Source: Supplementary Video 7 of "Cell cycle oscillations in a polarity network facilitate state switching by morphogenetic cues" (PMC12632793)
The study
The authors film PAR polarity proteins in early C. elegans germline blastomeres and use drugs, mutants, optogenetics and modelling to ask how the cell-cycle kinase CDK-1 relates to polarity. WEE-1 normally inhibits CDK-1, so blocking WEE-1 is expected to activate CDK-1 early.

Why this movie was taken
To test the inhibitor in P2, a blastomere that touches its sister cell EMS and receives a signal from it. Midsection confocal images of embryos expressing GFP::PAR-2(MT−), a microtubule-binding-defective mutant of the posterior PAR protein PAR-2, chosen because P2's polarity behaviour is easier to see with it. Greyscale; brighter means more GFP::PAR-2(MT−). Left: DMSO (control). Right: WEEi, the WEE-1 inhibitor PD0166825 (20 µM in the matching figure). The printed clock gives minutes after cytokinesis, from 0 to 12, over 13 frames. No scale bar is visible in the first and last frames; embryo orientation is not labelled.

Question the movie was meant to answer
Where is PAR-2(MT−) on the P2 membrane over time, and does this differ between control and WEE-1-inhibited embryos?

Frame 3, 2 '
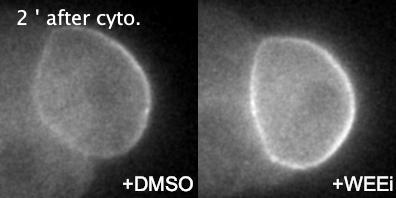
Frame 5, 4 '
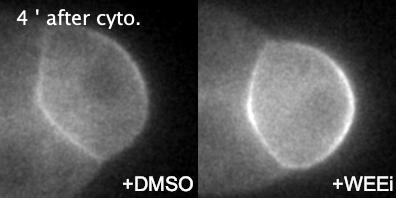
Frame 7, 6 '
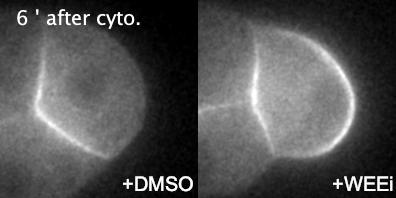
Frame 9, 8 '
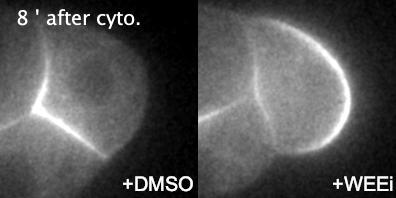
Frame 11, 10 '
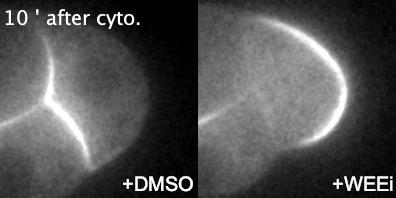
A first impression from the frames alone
Inhibited P2 starts the polarity reversal, passes through a two-domain state, then aborts and rebuilds the wrong domain. Seen: the contact corner brightens from 3' and is very bright at 5', while the free-surface domain dims and narrows. At 6' the free-surface domain brightens again while the contact is still bright, and the contact then fades through 7-8'. The cell therefore responds to the contact cue and then loses that response. At 6' both domains are strong together, so the rebound does not begin as a simple transfer from contact to free surface. Inference: a general rise in membrane loading (for example, CDK-1-dependent feedback) may come first and rescue the remnant old domain, with competition for PAR-2 deciding the winner afterwards. One embryo with a brighter start, so higher PAR-2 dose is a live alternative.

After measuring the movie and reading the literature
Drug-treated P2 starts, then abandons, polarity reversal
In the one filmed worm germline cell P2 treated with a drug that lifts the brake on a cell-cycle kinase, a polarity protein thins at the edges of its outer-surface patch, reloads there within one minute while the patch at the neighbour contact is still present, and only later leaves the contact; the paper already reports the two-patch stage and the failed reversal.

Several deciding tests cannot be run here: separate traces for each embryo, volume imaging, PAR-2 dose matching and alignment to nuclear envelope breakdown. The movie holds one inhibited and one control embryo, so the kinetics below are one of one.

P2 is born with PAR-2 over its whole membrane. An early cue biases PAR-2 away from its neighbours; a later EMS signal draws it to the contact. The question is whether inhibited P2 begins this reversal and then abandons it.

In the inhibited embryo, free-surface PAR-2 falls from 63 to 41 grey levels over five minutes, then reaches 66 in the next frame. That +25 step is more than three times any other. The loss lies mainly in the flanks. At the posterior-most cortex raw brightness dips only at 5', and part of the decline in excess reflects rising cytoplasm. The rebound itself is present in raw peaks in all three sectors. The contact does not fall at that step; its loss begins two frames later. So both domains coexist at 6-7', and a simple transfer from the contact is not what starts the rebound. P2 cytoplasm falls as the membrane refills, but EMS cytoplasm also dips at 5'->6'. Edge sharpness shows no defocus, yet traced area changes at 5'->7', so plane drift stays possible. The DMSO posterior empties by 5-6' and stays empty (a simpler measure).

The reported contact brightening at 3-5' is not supported: relative to adjacent cytoplasm the contact is flat from 0' to 7'.

The paper covers most of this. Its text describes the posterior domain persisting, transient coexistence of two domains, loss of the anterior one and failed reversal, citing this movie. Fig. 5d shows the mean asymmetry of eight inhibited embryos dipping at 5' then climbing, though this ratio cannot separate posterior loss from contact gain. Fig. S15a shows PAR-6 cleared from the posterior at 6'. The simulation in Fig. S18b shows posterior dimming, recovery, then loss of the contact patch; its cue was timed to match the data. The published version keeps the same wording.

The best explanation is therefore the authors': early CDK-1-driven antagonism against aPARs rescues the old domain. That cause is not tested by this movie. General PAR-2 loading, dose and plane drift remain as less likely rivals.

What is left as new is small: in one embryo, flank loss, then refilling within a minute, ahead of contact collapse. The nuclear shadow fades at about that time (visible to 6', gone by 8', by eye), but a mitotic-entry trigger is inference. Plotting posterior and contact separately in the authors' eight embryos would settle how general this is.

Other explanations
1. General rise in PAR-2 membrane loading, the first reader's mechanism. For: whole-contour mean 31 -> 47 at 5'->6' with the contact not falling, and cytoplasm falling. Against: the contact's rise is within error; posterior aPAR clearance explains reloading without it; WEEi effects on P1 PAR-2 polarization are described as modest. About 12% as main cause.
2. Focus or shape change. For: area and outline change at 5'->7'; the posterior-most dip is essentially one frame in raw peak. Against: constant edge sharpness, flank loss over several frames, dip in the n=8 mean. About 10% as sole cause of the dip. The deciding test, volume imaging, is not available.
3. Higher PAR-2 dose. For: WEEi embryo brighter at 0' (cytoplasm 139 versus 105; membrane excess about 57 on the contour versus about 28 by the DMSO ray measure, not the same method); panel display scaling unknown. Against: Fig. 5d separates 9 DMSO from 8 WEEi embryos. About 5% as sole cause. Dose-matched embryos are not available.
4. Bleaching or saturation. Bleaching cannot raise signal and saturation is minor before 8'. About 1%.
5. Off-target drug effect. cdk-1as specificity is shown in P1, not P2. About 2%, not excluded.

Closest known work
Nearest: PMC12632793 (source, opened): same experiment, two-domain state and failed reversal. Left as new: only the separate kinetics and their order, in 1 embryo.
PMC13170641 (Sci Adv 2026 version, opened for passages): same wording on persistence and coexistence; no dimming and rebound in the passages read; its figures were not viewed.
PMC6417861 (opened for passages): air-1(RNAi) zygotes, about 76% with two PAR-2 domains; two domains in one cell, but a zygote, no neighbour cue, no WEE-1 inhibition.
PMC4319824 (not opened, abstract): CDK-1 and B-type cyclins affect PAR-6 in early embryos; no P2 reversal in the abstract.

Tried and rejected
Strong contact brightening at 3-5' as excess signal: tested, not supported. Defocus at 5': edge sharpness gives no support, but area changes leave plane drift open. Automatic DMSO contour failed on the clock text and emptied posterior; replaced by a ray measure, so the two panels were not measured identically. Two nuclear-contrast scores too noisy; timing rests on eye. Three other movies had no comparable P2. Could not be run: per-embryo traces of the 8 WEEi embryos, volume imaging, dose matching, NEBD alignment, drug timing.

